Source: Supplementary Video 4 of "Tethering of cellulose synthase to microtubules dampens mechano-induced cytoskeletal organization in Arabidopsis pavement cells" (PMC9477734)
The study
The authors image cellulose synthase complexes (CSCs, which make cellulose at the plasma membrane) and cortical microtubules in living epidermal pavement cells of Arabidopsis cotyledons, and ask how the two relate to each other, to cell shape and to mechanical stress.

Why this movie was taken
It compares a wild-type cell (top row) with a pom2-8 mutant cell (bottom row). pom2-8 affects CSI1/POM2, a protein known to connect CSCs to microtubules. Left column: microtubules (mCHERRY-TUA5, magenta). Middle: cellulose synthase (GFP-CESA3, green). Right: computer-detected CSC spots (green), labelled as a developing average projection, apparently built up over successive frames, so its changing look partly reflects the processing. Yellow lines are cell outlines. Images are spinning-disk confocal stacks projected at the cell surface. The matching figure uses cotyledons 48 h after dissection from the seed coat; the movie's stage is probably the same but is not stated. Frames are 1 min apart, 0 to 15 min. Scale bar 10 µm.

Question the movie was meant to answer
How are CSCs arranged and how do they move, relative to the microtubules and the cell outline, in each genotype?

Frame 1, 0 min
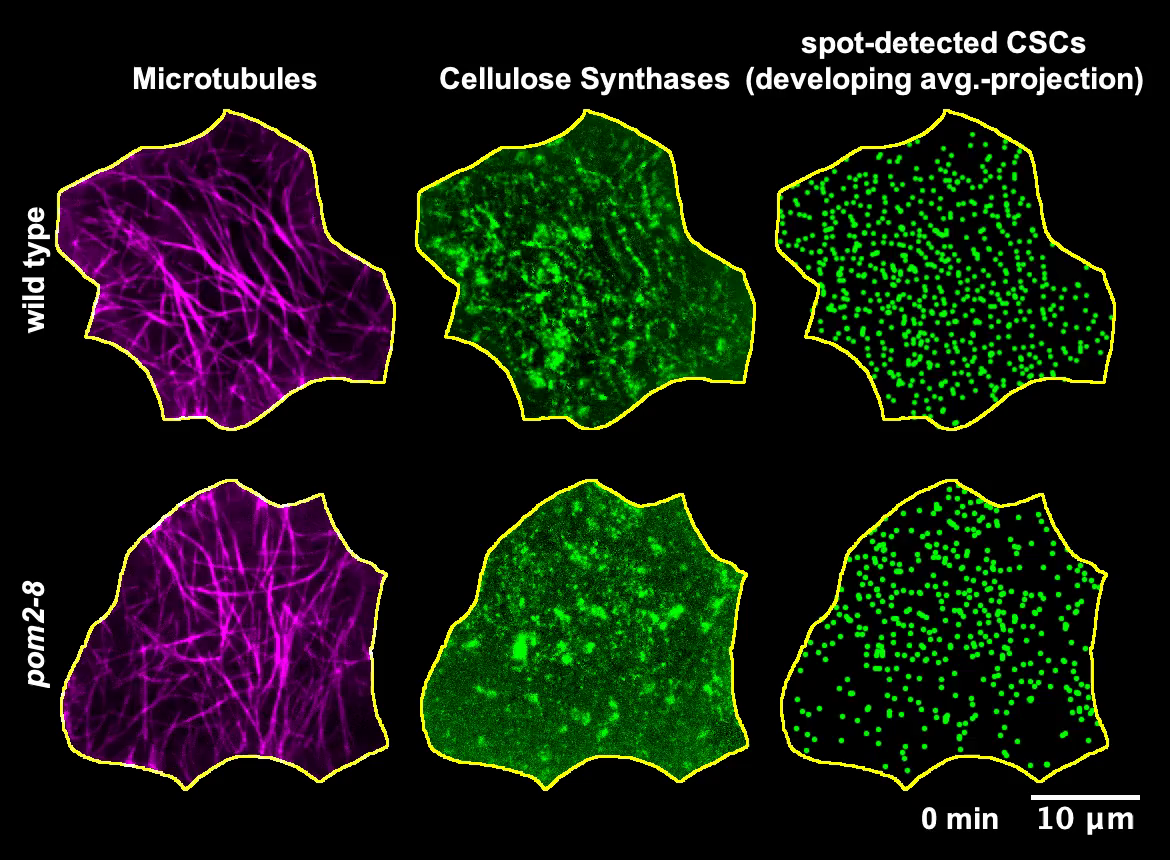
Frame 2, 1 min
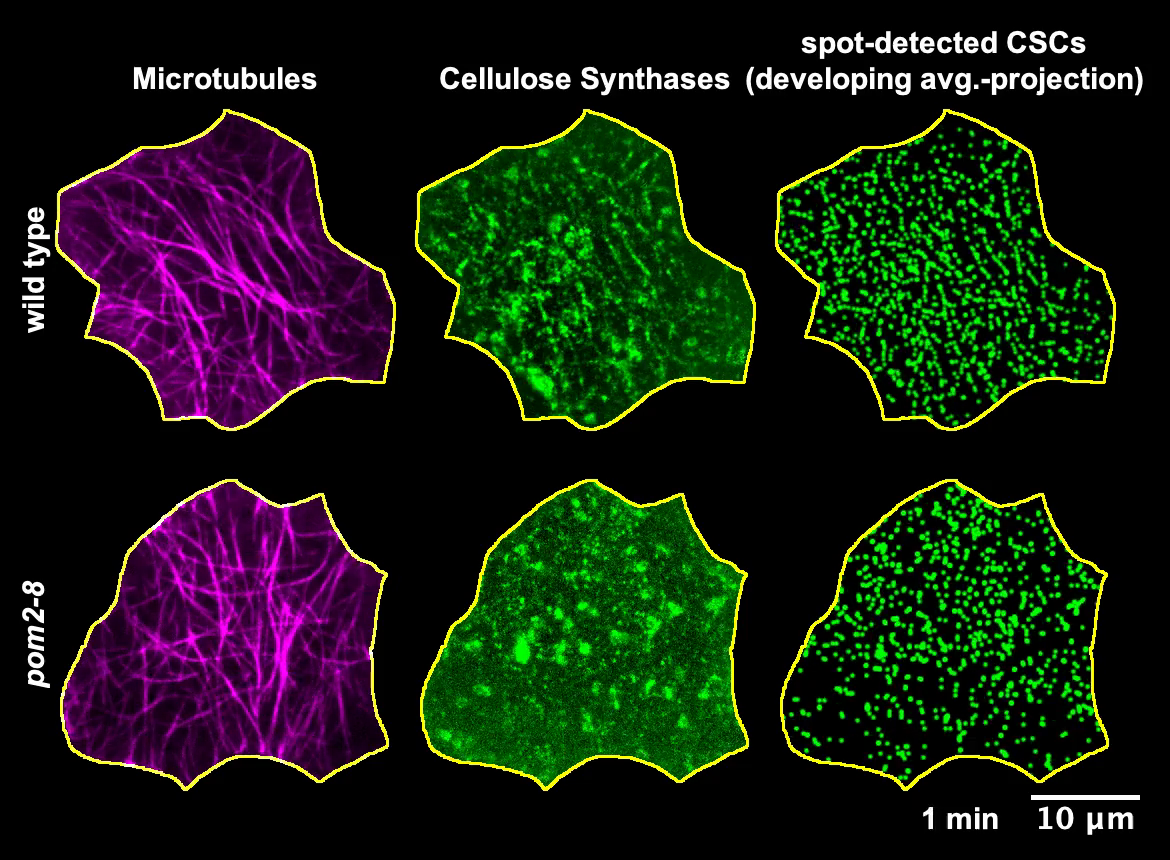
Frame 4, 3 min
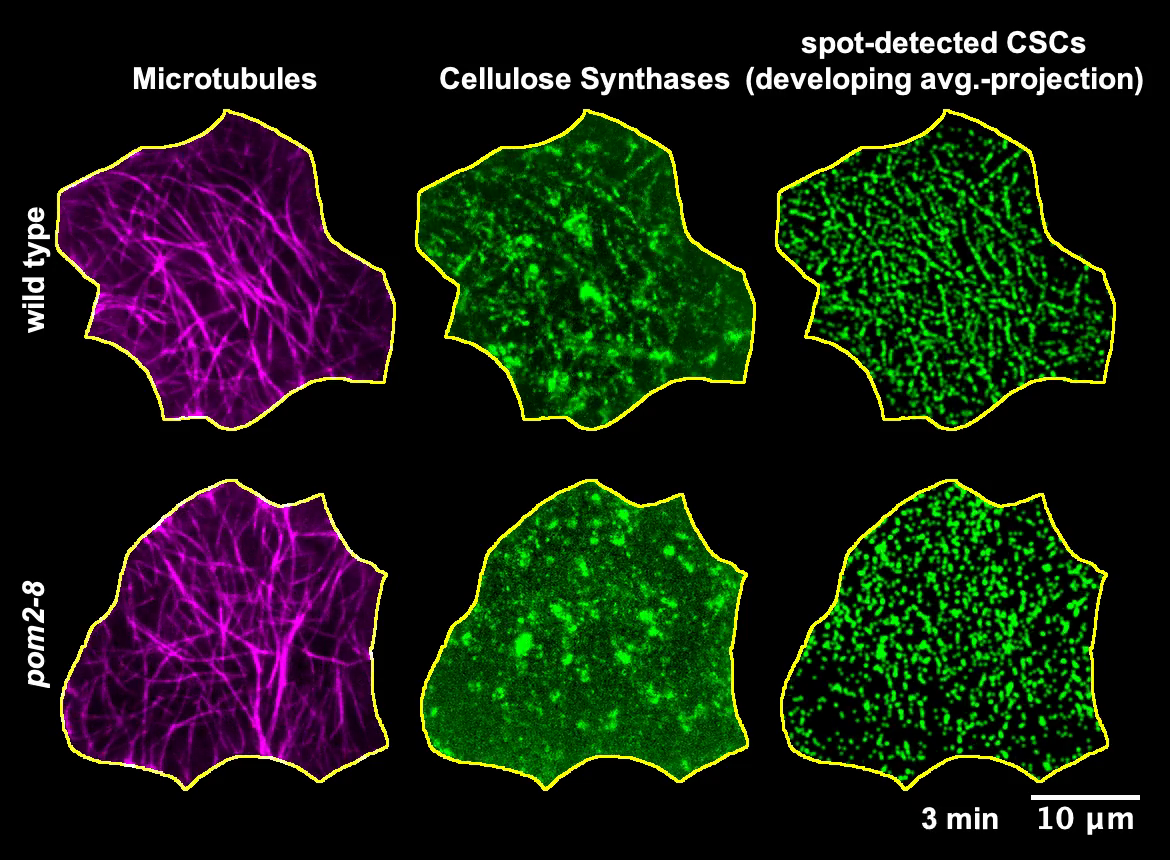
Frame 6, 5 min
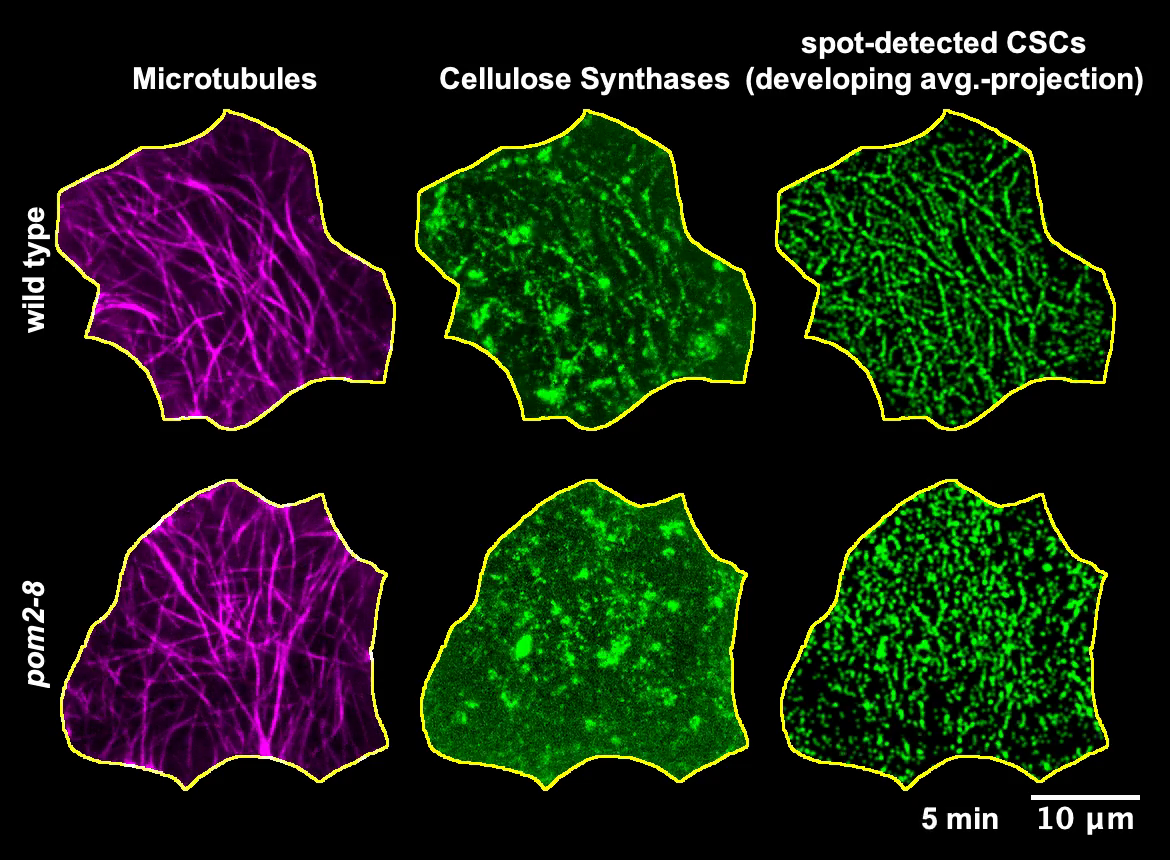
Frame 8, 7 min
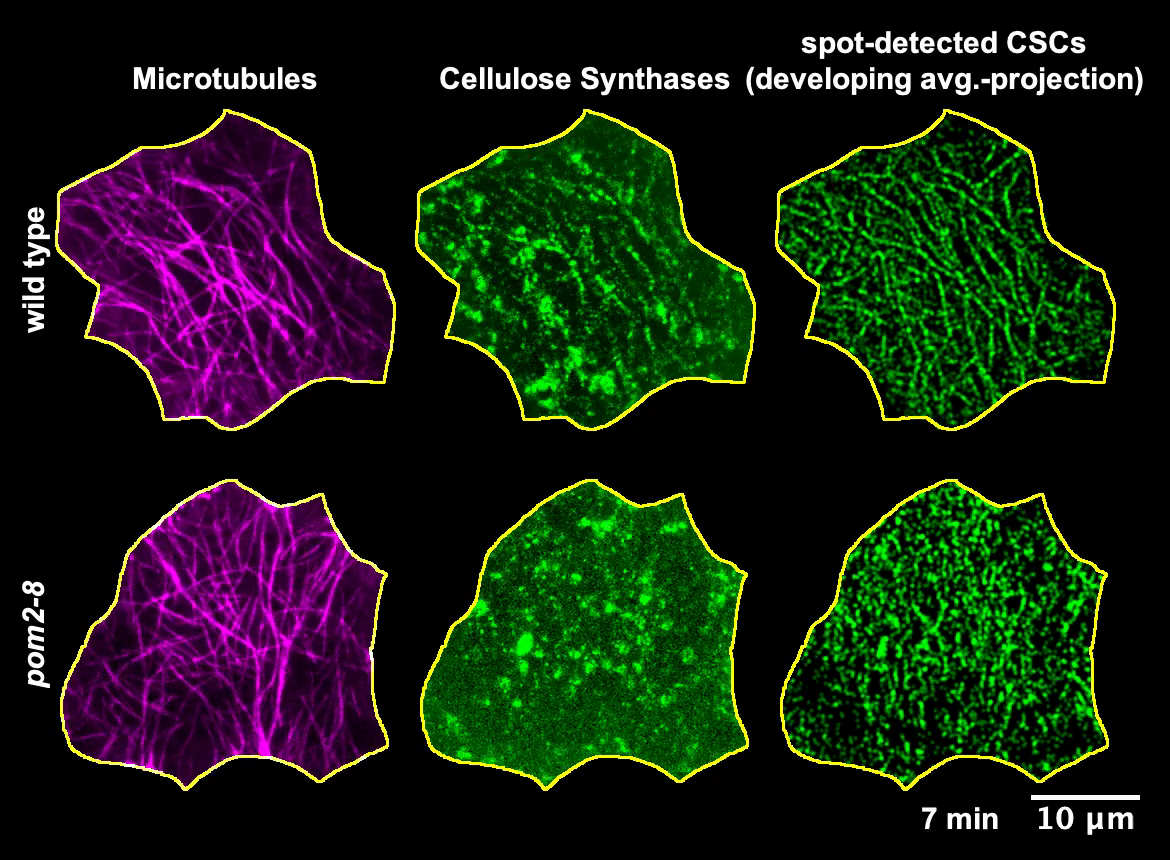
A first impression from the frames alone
CSC rows keep a memory of where microtubules were several minutes earlier. The notes' measurements show that wild-type CSC rows match the microtubule array of five minutes earlier as well as the current one (0.30 each), but match the array five minutes later only half as well (0.14). This asymmetry fits a one-way transfer of order with delay: microtubules set a CSC course, and the CSCs hold it after the bundle has moved. Slow CSC travel and guidance by existing cellulose are known from other work and could supply the memory. A delay visible in one unperturbed cell would act as a low-pass filter, so that only lasting bundles write the wall. The filter idea is inference.

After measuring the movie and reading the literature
Cellulose-making rows trail the microtubules by minutes
In all three unwounded wild-type leaf cells measured, rows of cellulose-making complexes matched where microtubules had been over the past few minutes much better than where they went next, as if each spot keeps a fading running total of its recent microtubules.

What is missing comes first. No microtubule was removed during imaging, no single cellulose synthase complex (CSC) was followed, and cellulose itself was not seen. What follows is order in time, in few cells.

Microtubules guide CSCs but rearrange within minutes, while CSCs move slowly. The first reader proposed that CSC rows remember earlier microtubules. In this wild-type cell, CESA3 matches microtubules of five minutes before (0.357) about as well as current ones (0.336), and those five minutes later less than half as well (0.156). All 11 frame pairs and 55 of 64 patches agree. The same asymmetry holds in 3 of 3 unwounded wild-type-background cells, from three movies, and appears in row orientation as well as position in all three. After ablation it is weak, though past exceeds future in 14 of 15 region-times.

The artefacts fail in the three cells. The channels are synchronous, and a pure time shift fits 10-30 times worse than a one-sided decay of 5-7.5 minutes. Image quality is steady. The authors' own single-frame spots agree in the one movie that has them. Future microtubules add nothing once present ones are known.

How long the microtubule stayed matters. Two minutes after it leaves, CESA is 0.03-0.09 where it had just arrived and 0.65-0.69 where it had stayed at least six minutes, at matched brightness, in 3 of 3 cells; reversing time abolishes this. It survives more than 0.3 µm from any current microtubule, so a sidestep does not explain it.

Yet nothing special is required. A plain linear running total of microtubule occupancy predicts most of that dwell dependence (0.51-0.61). Delivery of CSCs to microtubules plus a few minutes of residence would suffice; guidance by existing cellulose may contribute and cannot be separated. The reader's low-pass filter therefore describes CSC density; that it filters the wall is inference.

Controls are single cells. Oryzalin shows no significant lag. In pom2-8 the lag is about four times smaller but not zero, and a weak dwell effect remains (0.25, CI 0.07-0.44) with no orientation lag. A genotype claim is not warranted. Event averages fall in oryzalin too, so I do not lean on them.

The source paper, in its text and Figs 1, 2, 5 and Supplementary Figs 1, 2, 5, gives time-averaged overlap, which hides the delay. That CSCs follow microfibrils when microtubule guidance lapses is already stated in PMC7843992. What remains new is the measured minute-scale kernel: a new case of a known kind. Next: more cells, 10-second frames, and acute microtubule removal.

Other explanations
1. Channel timing offset: rejected in 3/3 WT cells; pure shift 10-30 times worse, inter-channel differences synchronous. 2%.
2. Bleaching, focus or quality drift: rejected in 3/3 WT cells; MT and CESA autocorrelations steady. Not excluded in ablation fields, where quality rises early. 3%.
3. CESA bodies or cumulative panels: rejected; live panel, bodies masked; authors' single-frame spots in Video 1 agree, MT z 0.358/0.369/0.139 at -5/0/+5. 2%.
4. MT merely sidestepped, or edge/bundle brightness: mostly rejected; dwell effect remains >0.2 and >0.3 µm from current MTs in 3/3 cells (DMSO falls to 0.48 vs 0.12), brightness matched, reversed time flat. 7%.
5. Existing cellulose tracks actively hold the CSC course: compatible, not separable; not required by the linear fit. 30%.
6. CSC rows steer later MTs: no support at 5 min; longer times or weak effects not excluded.
7. Long-lived MTs and CSC-rich places share a cause: time asymmetry argues against it as the whole story, but only an acute MT removal would exclude it. 10%.

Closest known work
Nearest opened: PMC7843992 (passages), which states that CSCs are guided by microtubules, and by microfibrils when they temporarily lose microtubule guidance (citing earlier work). Same: CSCs keep course off MTs. Left as new: the lag curve, its 5-7.5 min time constant and dwell dependence in undisturbed pavement cells.
PMC9065968 (passages): review citing Chan & Coen 2020 on guidance by cellulose tracks already laid; late oryzalin only partly disrupts pattern. Differs: drug and secondary wall.
PMC3952479 (passages): review; CSC trajectories follow MT reorientation and rotate 'simultaneously' with MTs; no minute-scale delay in the passages read.
PMC6161165 (passages): CSC speed independent of MT proximity; no lag.
PMC9477734 (source, opened): time-averaged overlap, drop in pom2-8.
PMC10656550 (search opening only): CSI1-dependent delivery to MTs.
Chan & Coen 2020, Paredez 2006 and Gutierrez 2009 were not opened and may contain related measurements.

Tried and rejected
Pure time shift; quality drift, body, clip and scale variants, rotated null; authors' spots; reversed-time dwell; sidestepping MT, and threshold beyond a linear filter, which was not needed.
Results that went against or weakened the reading: event averages also show a CESA drop at tubulin loss in oryzalin (0.39 to 0.08 in 2 min) from shared zero-lag signal, so they are not specific, and the WT_v4 loss curve is bumpy (0.26 at 2, 0.40 at 4 min). Free kernel regression still has weight at its -7 min limit, so tau is poorly bounded above. pom2-8 tau of 12 min rests on very weak correlation. pom2-8 has no orientation lag but keeps weak position lag. One of 15 ablation region-times is reversed (0.216 vs 0.220). In WT_v1 zero lag is slightly above -5. The earlier dwell table without brightness matching is superseded.

